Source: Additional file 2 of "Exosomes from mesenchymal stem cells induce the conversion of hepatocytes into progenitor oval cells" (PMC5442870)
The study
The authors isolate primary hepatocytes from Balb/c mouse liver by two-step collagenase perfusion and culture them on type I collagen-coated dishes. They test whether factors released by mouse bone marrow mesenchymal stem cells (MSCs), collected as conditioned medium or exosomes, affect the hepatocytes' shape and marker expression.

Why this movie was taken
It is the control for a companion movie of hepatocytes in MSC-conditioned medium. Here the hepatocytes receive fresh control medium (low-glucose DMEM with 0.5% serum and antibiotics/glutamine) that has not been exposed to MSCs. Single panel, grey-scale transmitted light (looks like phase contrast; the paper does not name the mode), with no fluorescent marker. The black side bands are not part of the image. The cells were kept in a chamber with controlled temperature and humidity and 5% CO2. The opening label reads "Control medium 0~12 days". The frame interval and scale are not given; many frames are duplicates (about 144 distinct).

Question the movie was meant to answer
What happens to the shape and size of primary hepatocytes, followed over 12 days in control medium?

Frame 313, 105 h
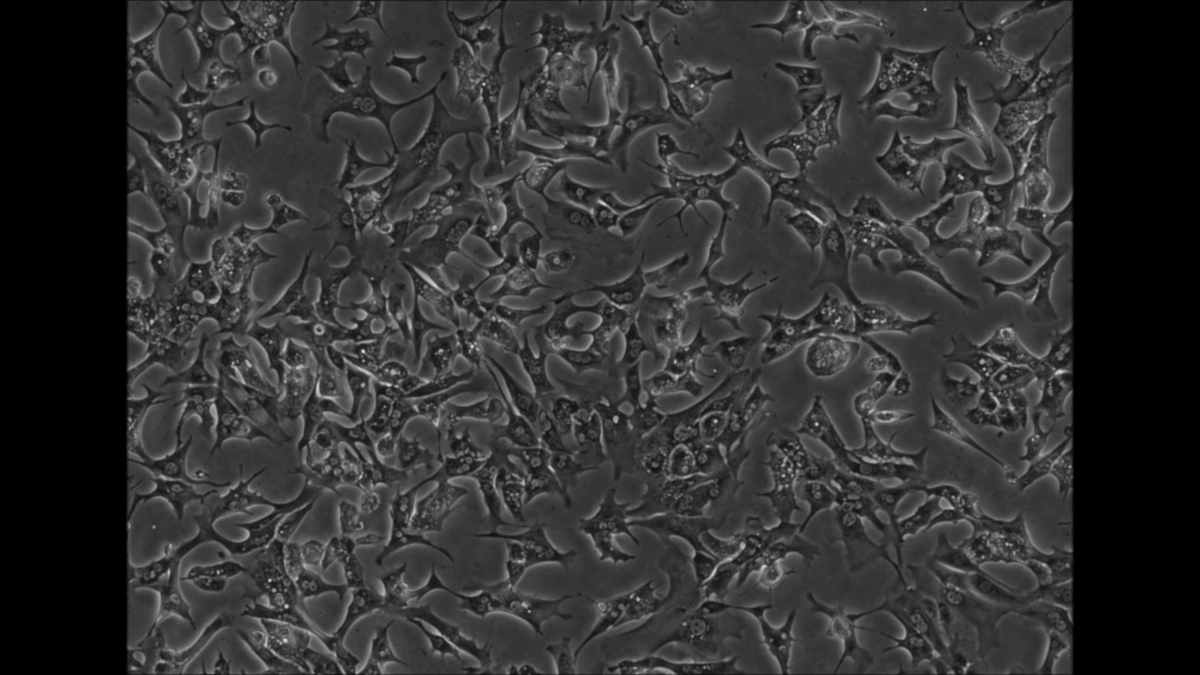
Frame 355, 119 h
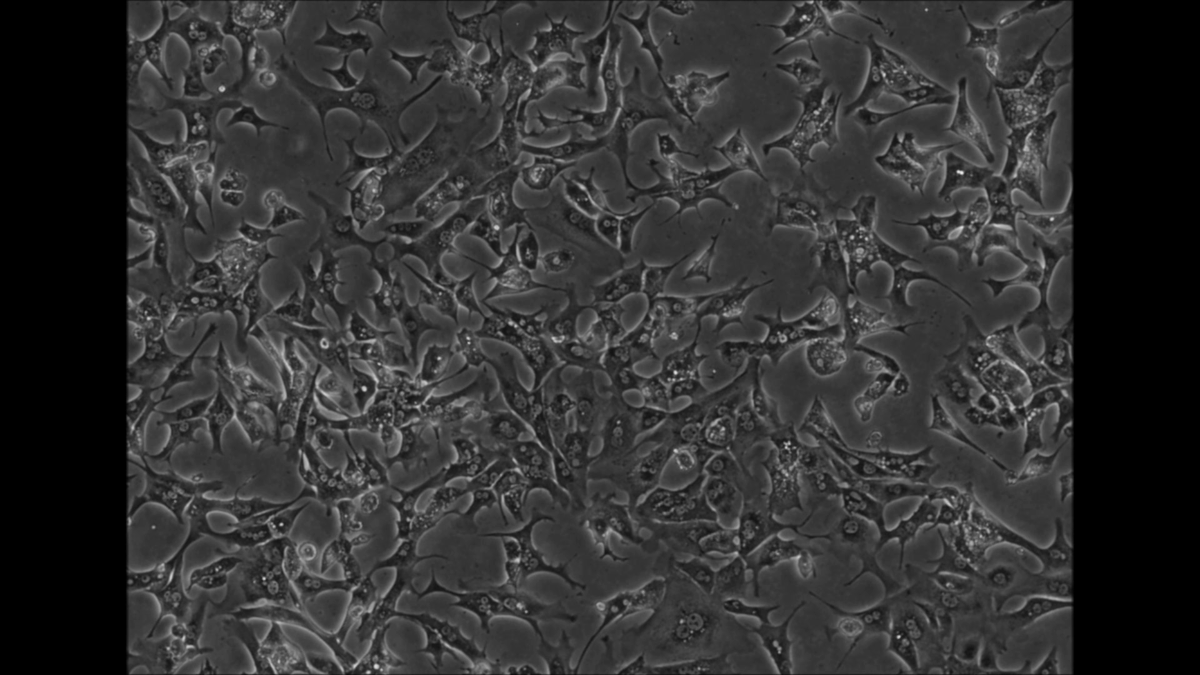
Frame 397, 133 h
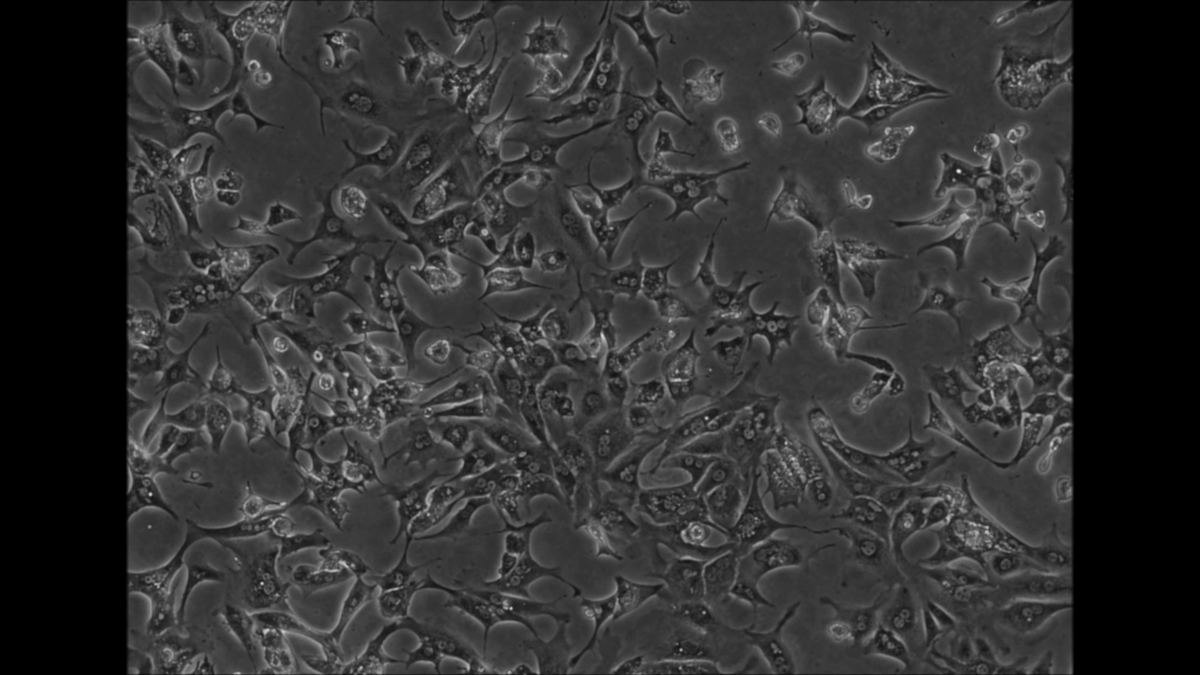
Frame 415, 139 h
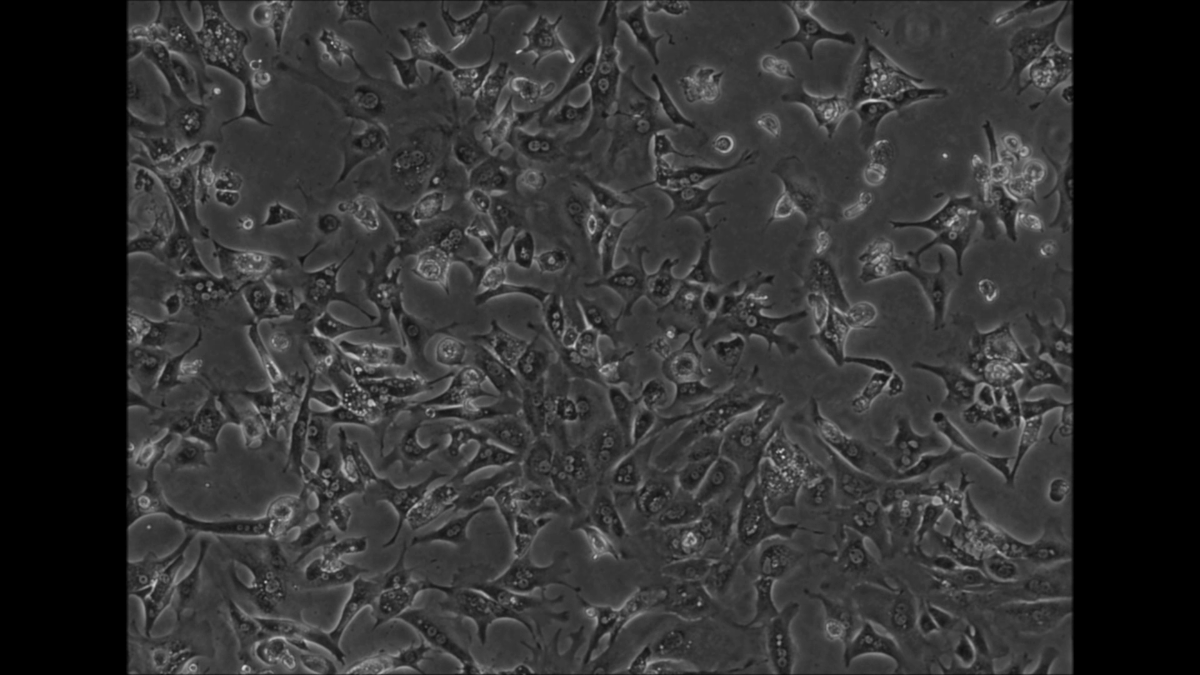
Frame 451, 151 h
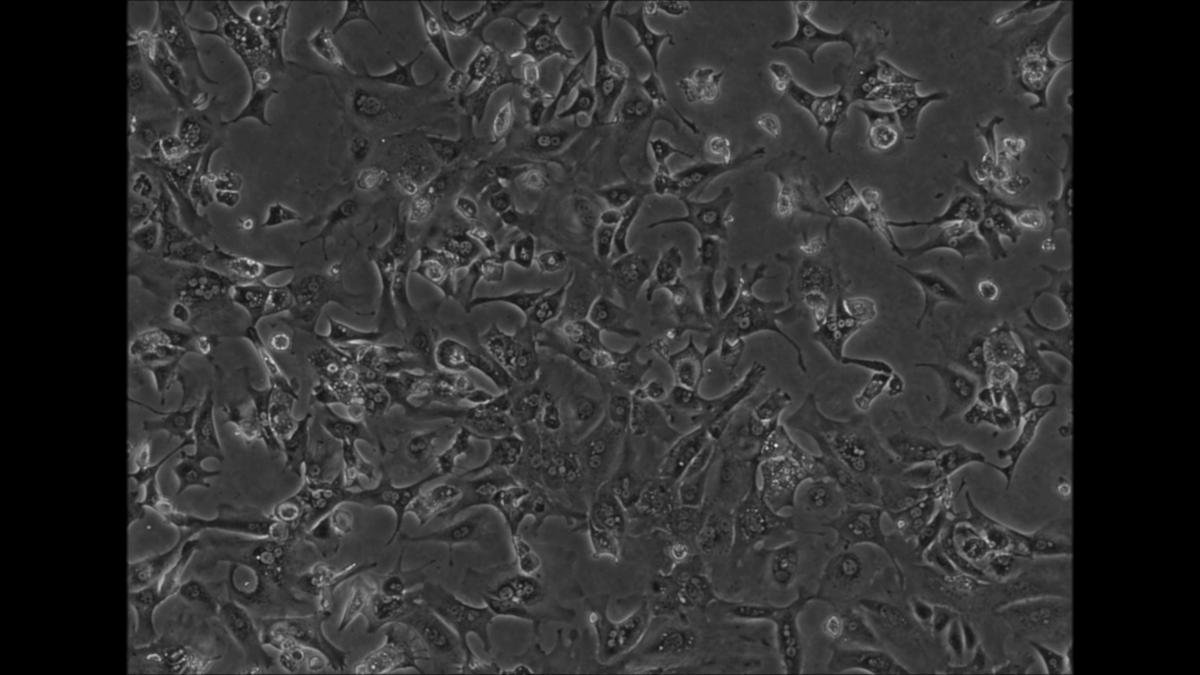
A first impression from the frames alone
The flat, large-nucleus state seems to expand outward from the lower centre and lower edge. Seen: very broad thin cells are evident along the lower edge by about 105-119 h, form a connected lower central zone by 139-163 h, and cover much of the field by 203-234 h. This order suggests spatial spread rather than uniform, cell-by-cell conversion. Inference: possible causes are a growing clone or non-parenchymal colony, contact-mediated lowering of tension, secreted factors or matrix deposition, or simply higher survival there. The one probable division lies in this zone but cannot by itself account for the expansion. If cells are being replaced, the final shape does not describe the starting hepatocytes.

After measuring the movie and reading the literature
Cultured liver cells flatten patchily, without clear front
Over twelve days in plain medium, many mouse liver cells thin out into broad flat sheets, but this starts at several separate places and the mild bias toward the lower middle of the picture is not clearly stronger than cells flattening independently would give.

Hepatocytes plated on collagen lose their tissue shape. In this control movie they first spread, then many become branched or spindle-like over about two to five days, and later become very broad, thin cells with clear nuclei. The question was whether that last change spreads outward from the lower centre and lower edge. No test here can settle a contact effect: not every cell was tracked, divisions were not fully counted, and there is one field.

The flattening is real. Classified flat area rises from 0.12 of the field at 105 h to 0.57 at 234 h, although the classifier separates flat cell from bare substrate only about 70% of the time. Flat cells line the lower edge by 99-119 h and a lower-central zone flattens between 105 and 165 h, as the first reader said.

The single origin fails. A cell in the upper left, far from the lower centre, is thin by 77-89 h, and at 105 h upper-left tiles are as flat as the lower ones. There is evidence the other way: rings round the lower centre flatten in loose outward order, 145 to about 200 h, one tile threshold gives rho 0.43, and two upper-right cells flatten late. But the origin was chosen after seeing the data. Across 300 blocks distance explains little (rho 0.17), above the independent-cell range only for the smallest cell size, and the best origin anywhere has p from 0.07 to 0.42. A weak regional bias is possible; a front is not demonstrated.

Replacement by a clone is not supported either. All five cells followed, at four sites, flattened as single cells with no division seen. They were hand-picked and are few. Many flat cells have two nuclei, as hepatocytes do, but no marker proves identity. Flat neighbours predict new flat area, yet one cell enlarging gives the same signal. Initial openness relates weakly to timing.

The companion movie cannot serve as a test: it starts nearly confluent with different contrast. That mismatch also weakens the paper's comparison of shapes.

The paper says control hepatocytes stay spread and flattened and shows stills from this movie, without spatial analysis. Spreading and fibroblast-like change in such cultures is published, most closely in PMC5517567. What remains is ordinary dedifferentiation, patchy and asynchronous. A useful test would track every nucleus with mosaic labelling at uniform density.

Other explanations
1. Growing clone or non-parenchymal colony as the main source (about 7%). For: one probable division reported by the first reader, not re-checked. Against: 5 of 5 followed cells flatten without dividing; distant early foci. Not excluded for cells not followed.
2. Contact-mediated, secreted or matrix spread (about 13%). For: neighbour coefficient, outward ring times, later upper-right cells, slight mesoscale correlation. Against: the neighbour test cannot separate one cell enlarging from one converting another; early distant focus; weak origin statistics.
3. Seeding density or survival sets the order (may modify any of these; about 30%, overlapping). For: lower right starts most open, smooth fraction 0.24 against 0.08-0.16; rounded debris upper right from 133 h. Against: initial emptiness predicts tile onset weakly and inconsistently (rho -0.11 to -0.15, p=0.32-0.47; -0.31, p=0.03; -0.42, p=0.003 for contrast).
4. Focus or display artefact for the whole effect (under 5%). Against: nuclei and edges stay visible in single cells that thin. Overall contrast does fall with time, so absolute areas are uncertain.

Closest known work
Nearest: PMC5517567 (passages opened): mouse hepatocytes in 21% oxygen spread, lose contacts and become fibroblast-like by days 3-5 with stress fibres. Same shape change; shorter, no spatial analysis.
PMC5442870 (source, passages opened): same movie, states flattened controls; no spatial order.
PMC3598962 (passages opened): hepatocytes on collagen monolayer spread from day 2 and rebuild actin; no front analysis in the passages read.
PMC11096382 (passages opened): lineage-labelled mouse hepatocytes become spindle-shaped within 4 days, then small proliferating epithelial cells. Supports hepatocyte origin of changed cells; different medium and outcome.
PMC11882756 (abstract only): heterogeneous dedifferentiation of pig hepatocytes over 7 days.
Left as new: only that the flattening is patchy with at least two early foci in one field, a minor detail. No paper on spatially propagating hepatocyte flattening was found in five searches.

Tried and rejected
Tile onsets at 6x8 (Moran's I 0.16-0.32, p 0.001-0.045): tiles share large cells, so this shows patchiness, not a front. Local-contrast half-threshold: many tiles never cross, no relation to distance from the lower centre (rho -0.09). Ring half-times alone suggested a front, but rings are few and the origin was chosen after seeing the data; the independent-cell null weakened it. Neighbour regression rejected as a contact test because blocks are smaller than cells. First classifier run did not finish, replaced. Companion smooth-area measure is biased by higher contrast. A lower-left cell could not be followed far enough back and was not counted.

